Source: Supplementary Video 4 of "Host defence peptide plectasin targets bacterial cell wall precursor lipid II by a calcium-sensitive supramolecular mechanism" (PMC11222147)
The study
The authors examine how plectasin, an antibiotic host defence peptide from a fungus, acts on membranes containing its target lipid II, a bacterial cell wall precursor. They use solid-state NMR, atomic force microscopy and activity assays, and vary the membrane lipids and calcium.

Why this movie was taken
It is one of a set of high-speed atomic force microscopy (HS-AFM) recordings comparing membrane compositions with and without calcium. There are no cells and no fluorescent markers: a synthetic bilayer of DOPC/DOPG (1:1, so partly anionic) with 1% lipid II lies on mica in buffer without Ca2+, and 1 µM plectasin is added. The image is surface topography; the gold scale presumably shows height, brighter being higher, though no height scale is printed. In similar AFM images the paper labels mica and lipid bilayer as separate regions. Single panel; 0.2 frames per second (5 s per frame), printed clock 0 to 555 s, stated to be relative to plectasin addition. Scale bar 100 nm.

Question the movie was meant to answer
Does the surface of this membrane change after plectasin is added without calcium, and if so how, where and when?

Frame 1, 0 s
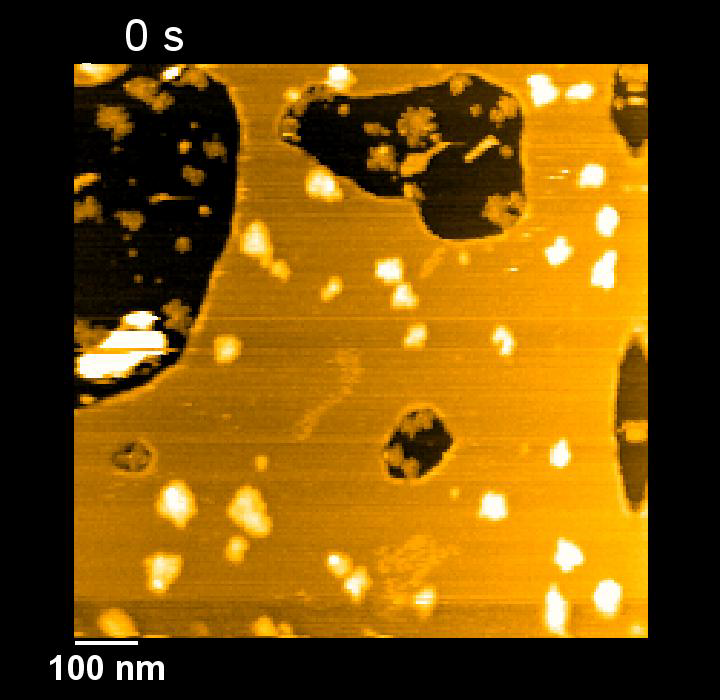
This is a minimal stand-in for a bacterial membrane: a fluid bilayer of neutral DOPC and anionic DOPG carrying about one lipid II per hundred lipids. Lipid II is the carrier that brings cell wall subunits across the bacterial membrane, and its pyrophosphate–sugar–peptide headgroup projects into the water, where plectasin can bind it. In bacteria, plectasin starves wall synthesis by sequestering this precursor in large plectasin–lipid II assemblies (PMC13139365) rather than by making pores. Because lipid II diffuses laterally, bound complexes could meet and assemble, and such clusters should rise slightly above the lipid. The experiment asks whether that happens without Ca2+.

At plectasin addition, the bilayer is a continuous, mostly smooth sheet interrupted by dark, sharply bounded defects, where the probe most likely reaches mica. Small low patches inside them are probably adsorbed lipid or peptide. Tall compact particles, tens of nanometres wide, dot the sheet and are probably unfused vesicles or aggregates; height alone cannot identify them. The sheet also already carries three faint, low textures: a curved band near its centre, a mottled, streaky patch below the small central defect, and a thinner trace beside a pair of tall particles. They could be the first plectasin–lipid II assemblies or pre-existing irregularities; growth in later frames would favour assembly.

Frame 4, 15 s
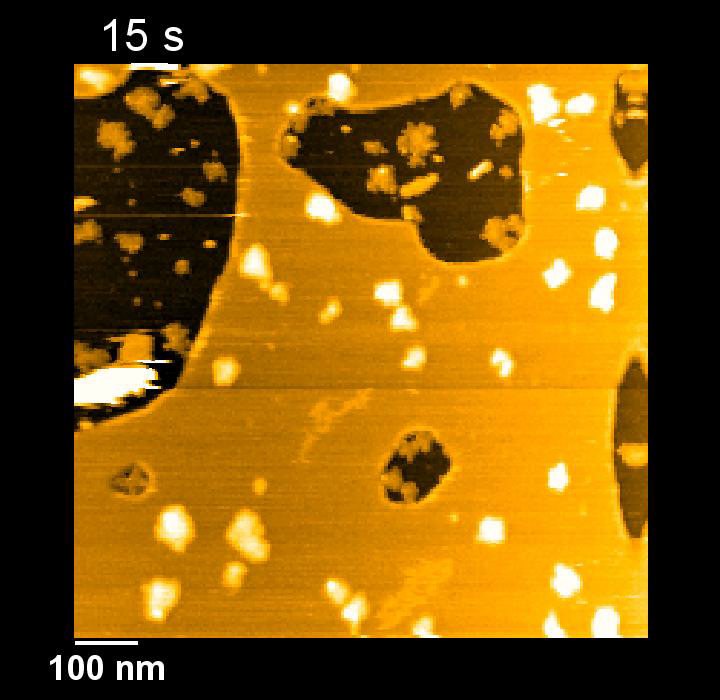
The faint raised textures behave as mobile, loosely held material in the fluid bilayer, which makes fixed irregularities of the sheet less likely. The central band, a smooth curve at first, has become kinked and irregular by 15 s, with its upper arm reaching away from the large mica defect. The mottled patch below the small central defect has drawn into a more compact, diagonal shape. Neither has clearly gained area, so this is rearrangement rather than demonstrated growth. Weakly associated plectasin–lipid II complexes that keep detaching, rejoining and diffusing could do this within seconds, although the scanning tip could also push such soft clusters.

The surrounding lipid holds: allowing for sample drift, the defects keep their outlines and the tall particles their mutual spacing, so plectasin is not visibly opening the membrane. On the exposed mica, some thin strands disappear and the large aggregate changes shape, probably loosely adsorbed material moved by the tip.

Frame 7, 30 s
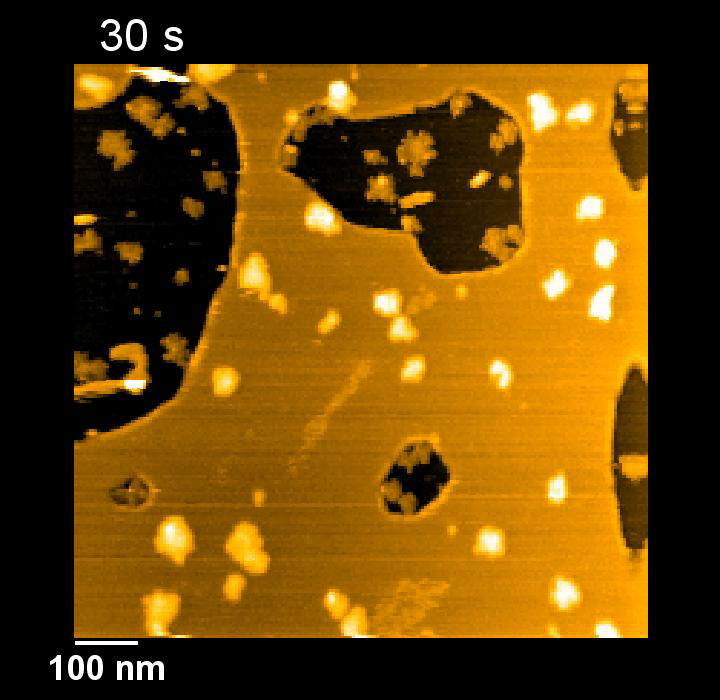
The raised material on the bilayer keeps reorganising without clearly accumulating. Allowing for drift, the kinked central band has pulled out into a thinner, nearly straight streak, longer by roughly a third, with its upper end reaching further away from the small central defect. The mottled patch has loosened from a fairly filled diagonal shape into an open, granular mesh, and a faint third patch beside a pair of tall particles has also changed shape. If these are plectasin–lipid II assemblies, such remodelling within 5–15 s suggests weak contacts between complexes that break and re-form as lipid II diffuses. Drag by the tip, or motion during the line-by-line scan, could account for some of the stretching.

The bilayer edges and most tall particles stay in register, so no pores or new defects are visible. The large aggregate on mica has collapsed to a hook-shaped remnant, probably swept away by the tip, showing that the tip can move loosely bound material.

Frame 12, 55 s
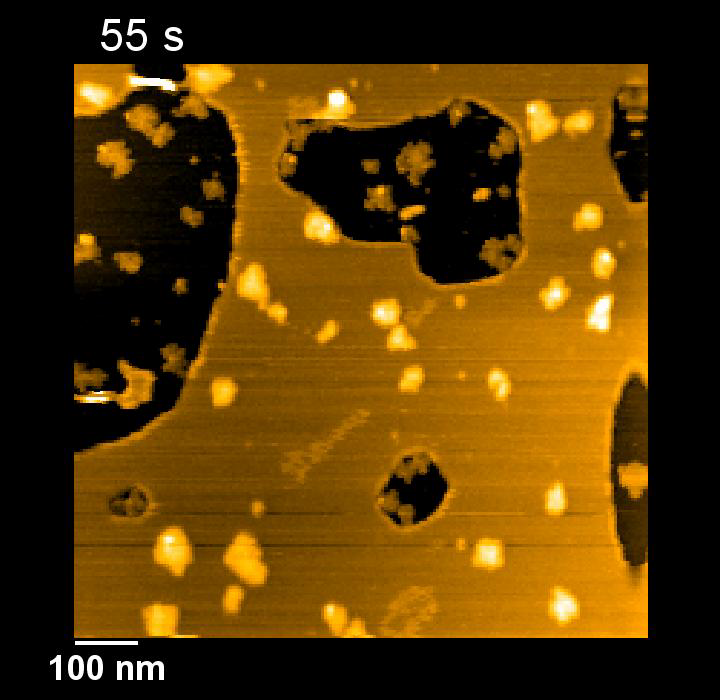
The raised assemblies keep turning over without maturing: the stretching of the central band reported at 30 s has reversed, so it was a fluctuation rather than the start of a growing fibre. The band fragments at 40 s, reconnects as a curved streak at 45 s, and by 55 s is roughly a fifth shorter, more oblique and grainy, with a broader lower end. The mottled patch passes through different meshes and now looks like an open loop, though it is partly cut off by the field edge, so its area cannot be compared. The patch beside the paired particles has thinned.

If these are plectasin–lipid II clusters, their contacts probably break and re-form within a frame or two, keeping gain and loss roughly balanced. Diffusion during scanning and tip contact could exaggerate these shapes. A faint raised patch beside a tall particle at a defect edge appears only at 55 s, next to a scan-line jump, so it is not yet convincing as new assembly. The bilayer itself shows no clear new openings.

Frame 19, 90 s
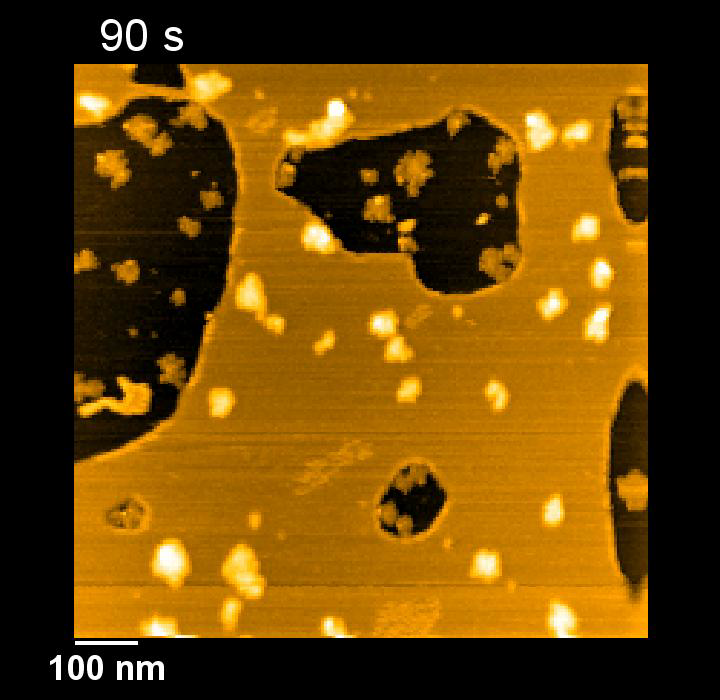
The low assemblies remain dynamic rather than maturing. Between 55 and 90 s the central patch fills out, stretches, contracts and ends as a shorter, grainy cluster with a broader upper end, with no sustained growth. This strengthens the case for reversible contacts between plectasin–lipid II complexes, if that is what the material is. The patch beside the paired particles has become more compact again.

A faint raised patch now lasts in the lipid strip between the two large upper defects. It is present from 60 s to 90 s near the tall particle at the defect edge, while its outline keeps changing. It may have assembled locally or diffused in from nearby.

The main lasting change is at that defect edge. By 60 s an elongated aggregate, as tall as the neighbouring particle, occupies the porous corner of the notched defect and then stays. It is probably a vesicle or lipid–peptide aggregate that settled on the edge, since it arrives within one frame.

The bilayer shows no new pores. A narrow, roughly bilayer-high bridge at the top of the largest defect replaces an earlier bright scan streak, so it may have been there already.

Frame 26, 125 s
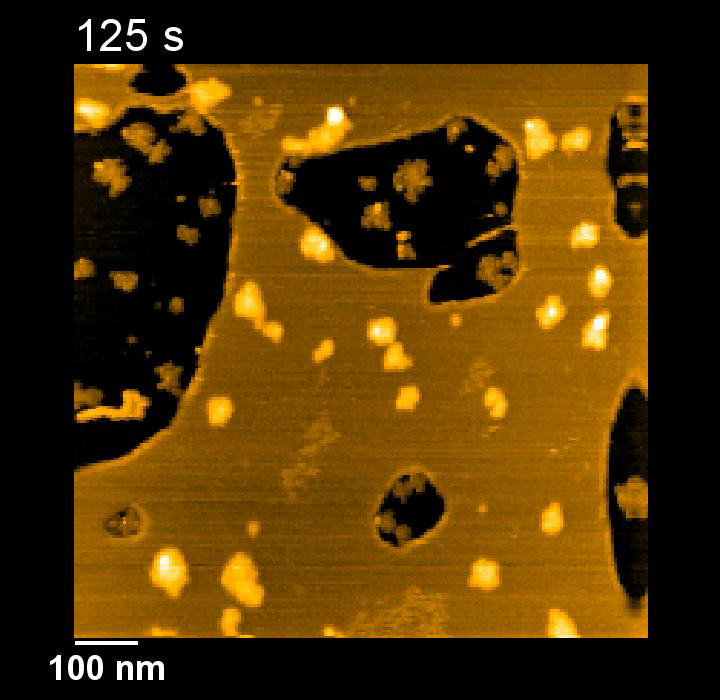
The bilayer edge of the notched defect is mobile, but without a clear net direction. Its outline is nearly kept until 120 s, with part of the lower margin giving way by about 10 nm since 90 s. At 125 s a tongue from one side and a thin strand from the other nearly cut off its lower lobe, and the lobe's inner edge has advanced by up to about 20 nm. Fluid bilayer can spread on mica and shorten its costly exposed edges this way, but the strand appears in a single frame, so the tip or a catch in mid-scan could equally have made it. Nothing here suggests pore formation.

The low patches still behave as mobile clusters. Corrected for drift, the patch beside the paired particles moves roughly 120 nm to lie near a single tall particle, becoming grainier, which favours drifting of a coherent but loose plectasin–lipid II assembly, if that is its identity. The central patch splits at 115 s, then rejoins, more upright and diffuse. The lowest patch shows more area, but because the field cuts it off, this could be growth or movement into view.

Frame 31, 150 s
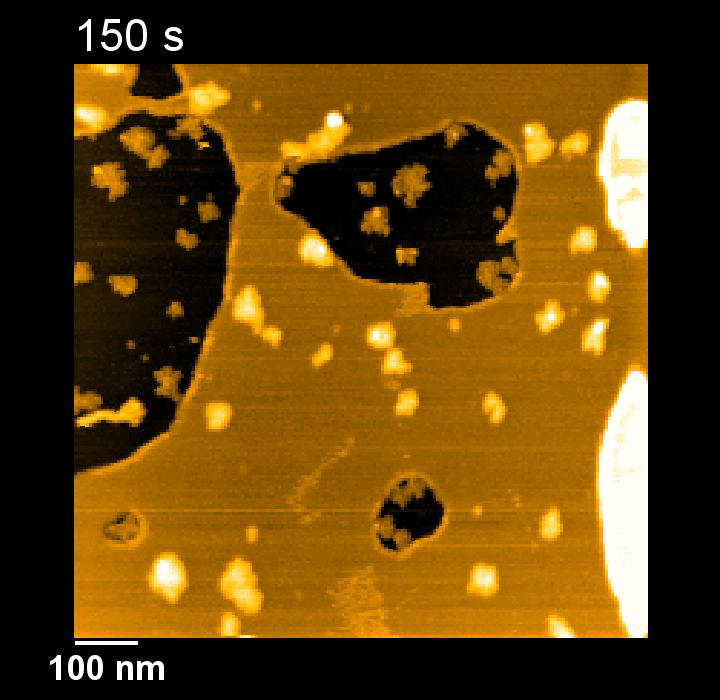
The raised patches keep migrating through the fluid bilayer, and defect edges now seem able to hold them. The patch near the single tall particle returns about 90 nm toward the paired particles by 145 s and shrinks to a trace there by 150 s. Just then a grainy patch appears at the corner of the notched defect. It may be the same material relocated or a local gathering of complexes. The patch in the upper strip moves into the narrow neck and by 150 s fills it between the two defects. The central patch thins to a curved thread of similar length, so exchange among plectasin–lipid II complexes, if that is what these are, still outweighs growth.

The near-closure of the notched defect's lobe does not last: by 130 s it is open again, with only a small nub and a slightly advanced inner edge left, while part of the lower margin retreats by a further 10 nm or so. The two edge defects saturate within one frame each, at 145 and 150 s, while keeping their outlines, which suggests a height-processing artefact, not deposited peptide.

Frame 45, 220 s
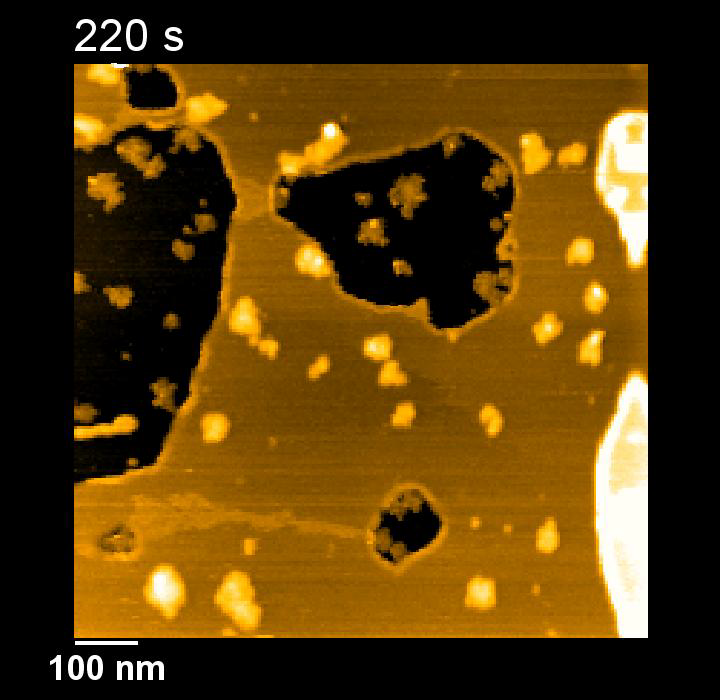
The raised material now holds a persistent form, apparently because defect edges anchor it. Within one frame, by 155 s, the curved thread and the lowest patch have gone from their former places and a fan-shaped patch lies between them, its tip reaching the small central defect. The two clusters have probably merged there, although the lowest one could instead have left the field. By 160 s the fan is a teardrop touching the defect. By 175 s it has stretched from about 180 to 330 nm, and the strand then lengthens more slowly until its far end meets the tiny defect at about 190 s, persisting to 220 s with that broad end still changing shape. This looks more like redistribution than clear growth. If these are plectasin–lipid II complexes, edge pinning probably slows their dispersal while their contacts stay loose.

The neck patch also persists between the two large defects, but the one at the notched corner is gone by 155 s, so pinning is reversible. Defect rims look thicker, perhaps from gathered complexes, though feedback overshoot could contribute. Parts of the large defects' lower margins retreat by roughly 10–20 nm after drift correction, a modest loss of lipid at existing edges, possibly tip-assisted; no new pores appear.

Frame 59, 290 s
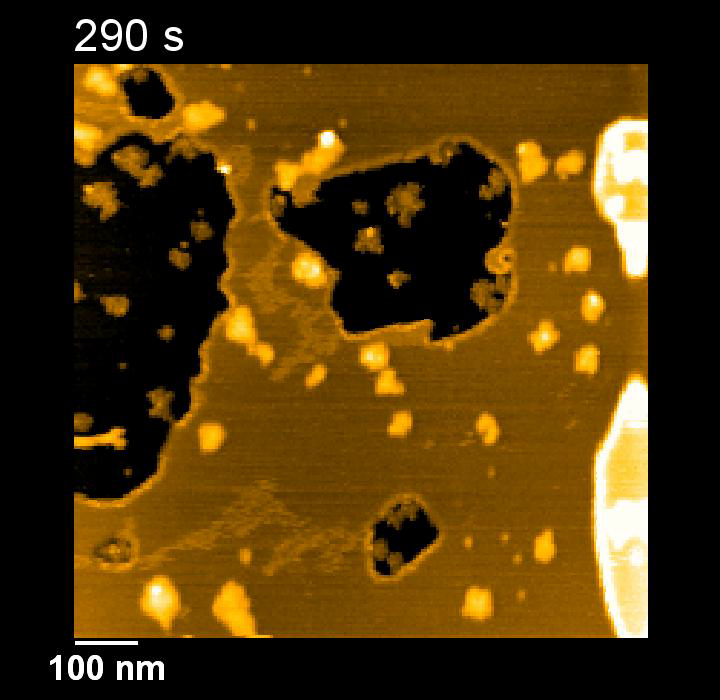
The raised assemblies are spreading into looser networks, and one may now be gaining material. By 245 s the neck patch has slid into the wider bilayer strip between the two large defects. It stays a compact band until about 270 s, then by 290 s becomes a faint mesh reaching about 200 nm, past the tall particles. If this is plectasin–lipid II, nearby complexes probably joined it, although loosening of existing material would also enlarge its outline. The strand tied to the small central defect breaks up from about 240 s into granular, oblique arms, so edge anchoring holds only for minutes.

Lipid is also leaving existing edges: after drift correction, the notched defect's lower margin retreats by roughly 30–45 nm, the latest part of a slow retreat since the start, while the largest defect's lower margin gives way by only about 10 nm and its side becomes scalloped. Tip wear or peptide at the rims, lowering edge tension, could explain this. Elsewhere bilayer-high material fills a corner beside the elongated aggregate. No new pore opens within the intact sheet.

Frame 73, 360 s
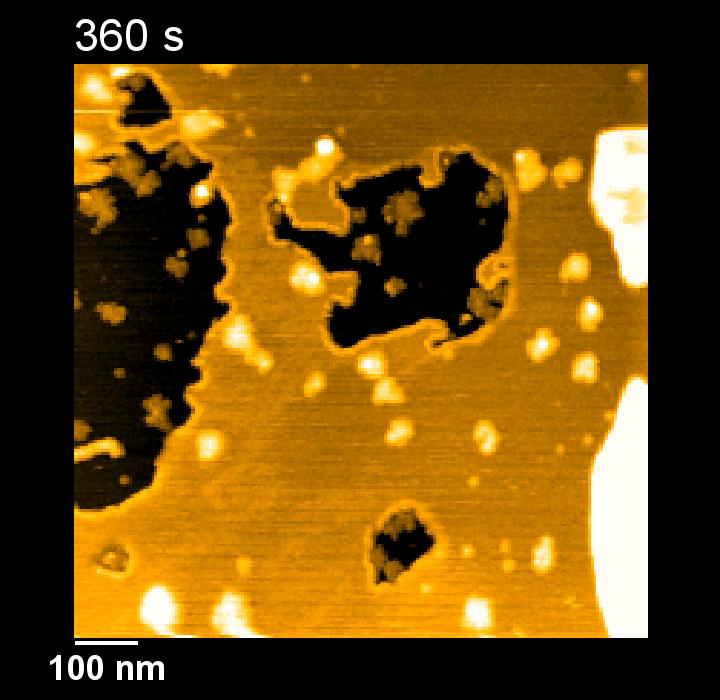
The raised material has spread enough that net growth, not just rearrangement, now looks likely. The mesh between the two large defects fills in until, by 325 s, it covers most of that strip and sends an oblique tail into the open sheet. At 350 s low bilayer remains there mainly as islands, and broad arms reach toward the changing network near the small central defect. More plectasin–lipid II complexes probably joined, though looser packing could add area. The pattern nearly vanishes at 335 and 360 s as the whole sheet reads higher; its return at 350 s suggests lost contrast rather than dissolution, so uniform coverage at 360 s is unproven.

The balance at the notched defect's edges has turned: its lower margin has stopped retreating and bilayer is advancing into it, so the defect loses nearly a fifth of its area. The corner fill becomes a rimmed lobe about 90 nm wide, and a roughly 40 nm tongue grows beside a tall particle. Both adjoin tall particles, so these may be vesicles donating lipid. No new pores appear.

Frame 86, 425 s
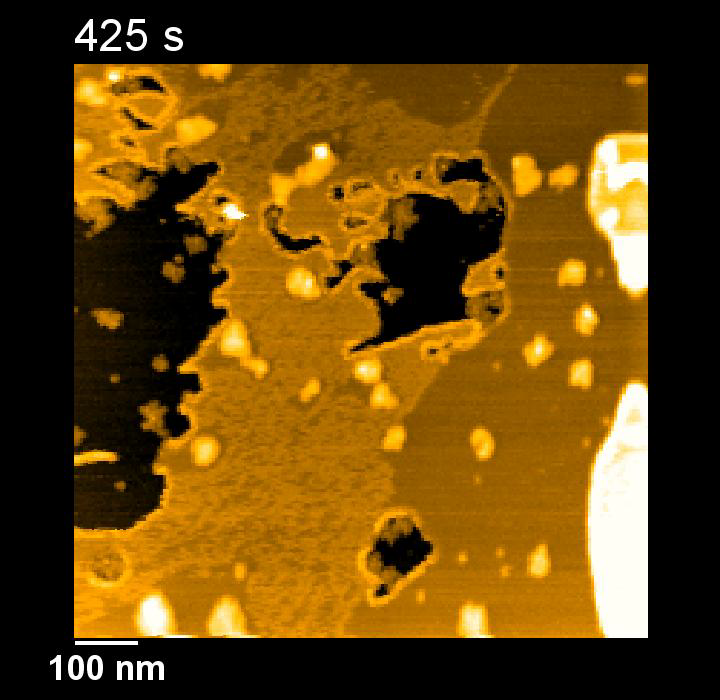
The raised material is condensing from an open mesh into a broad domain, which makes net growth much more convincing. Its texture returns by 375 s, confirming lost contrast at 360 s. The network then fills below the large defects by about 405 s, and from 405 to 425 s it spreads past the elongated aggregate into previously smooth bilayer, with thin oblique strands running ahead of it, one from the notched defect's corner. A distinct boundary now separates it from lower bilayer and moves at about 2 nm/s below the notched defect, suggesting dense and dilute phases. If plectasin–lipid II drives this, complexes probably join from the surrounding lipid; with only 1% lipid II, though, such coverage probably includes intervening lipid, unresolved gaps or peptide on anionic DOPG.

Bilayer-high material also invades the notched defect as fingers that join, trapping small mica holes, and halves its area by 425 s. It nearly fills the defect in the upper corner and, from about 390 s, enters the top of the largest defect. Nearby tall particles persist, so vesicle donation now looks less sufficient; peptide-driven sheet expansion is possible. The largest defect's lower margin still retreats about 20 nm, perhaps through tip wear or lipid redistribution.

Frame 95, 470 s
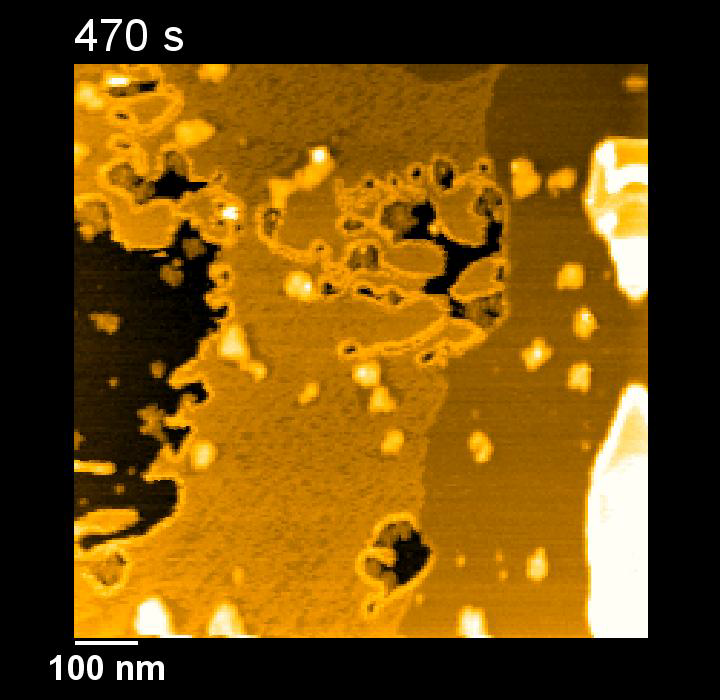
The raised domain is still growing outward and becoming more uniform, as expected if its sharp edge is a growth front separating dense and dilute phases. Between 425 and 470 s the front below the notched defect advances roughly 50 nm, about 1 nm/s, passing around the tall particles. The bay of low bilayer above that defect shrinks to a remnant, and the mesh gaps become finer. Plectasin–lipid II complexes probably join at the front, although peptide binding to DOPG could contribute.

The sheet also spreads faster onto mica. A lobe along the notched defect's lower side grows by roughly 100 nm, leaving mainly narrow channels; another crosses the top of the largest defect from about 455 s, and a finger enters the small central defect. Most invasion starts where the raised domain meets an edge, supporting peptide-driven expansion. Abutting lobes keep raised seams, suggesting coated rims that resist fusion and making feedback overshoot alone less likely. Elsewhere the largest defect's lower side still retreats about 20 nm, so sealing is uneven.

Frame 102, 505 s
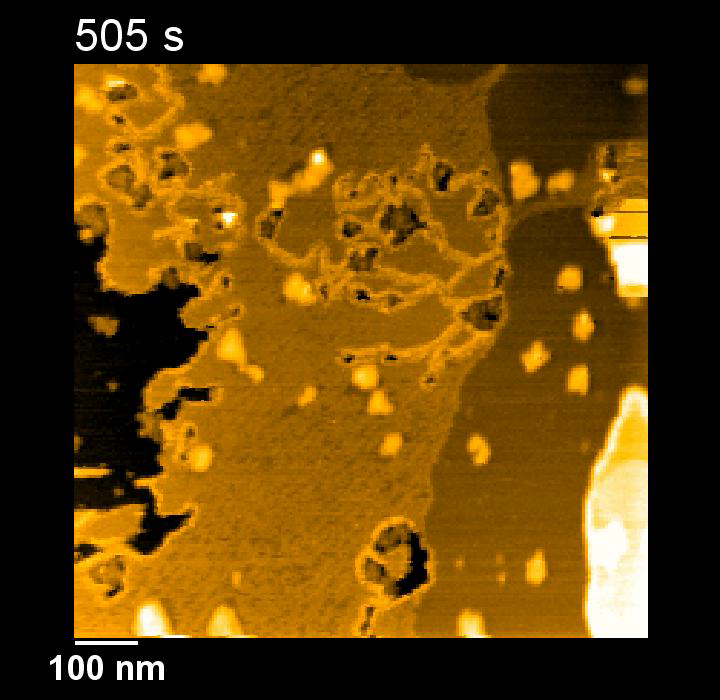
The sheet's spread onto mica has nearly closed the notched defect: opposing lobes meet across it by about 490 s, leaving only pits, several around low material adsorbed on the mica that probably obstructs them. The raised seams persist for at least 15 s after contact, strengthening the idea that coated rims touch without readily fusing. The largest defect fills too. Its upper lobe advances about 70 nm and parts of its side about 50 nm, so the lower side that was retreating now mostly expands, apart from a sharp inlet. Inserted plectasin or peptide-bound lipid probably adds area to the sheet.

The raised domain still advances over low bilayer, by roughly 10–40 nm, and a thin raised strip now reaches the upper edge defect. That defect has been drawn as saturated height since 145 s; from 495 s its scan lines progressively return to a normal level, and by 505 s they show domain-high sheet with seams and pits like those in the other filled defects. Sheet has probably spread into it as well, at a time the artefact hid. No pores open within the intact low bilayer.

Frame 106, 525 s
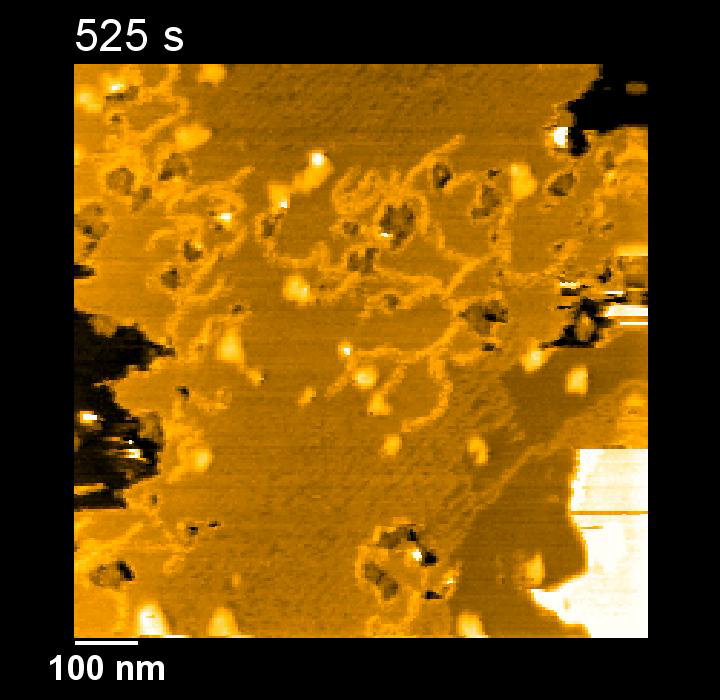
The transformation of the remaining low bilayer turns from steady front growth into an abrupt takeover. Until 515 s the domain edge below the notched defect barely moves; by 520–525 s domain-high sheet covers the strip between the former front and the upper edge defect, well over 100 nm. Another raised border has advanced from the side of the edge defects, so the low bilayer is now being converted from two sides. One paired particle is replaced by a pit.

Part of the low bilayer in the upper corner drops to mica level on display. Its displayed height had been sinking since about 500 s while it still looked intact, single scan lines over bilayer elsewhere drop to the same level, and parts of its border run along scan lines, so lost tracking or height processing could produce this. A real tear, through strain or the tip, cannot be excluded, but nothing shows a plectasin pore.

The largest and small central defects keep filling. Raised strands now grow roughly 80–90 nm across intact domain, so coated, abutting rims cannot be their only origin. Near the remaining front, fine oblique strands extend into low bilayer, suggesting directional plectasin–lipid II assembly, though folded lipid is possible.

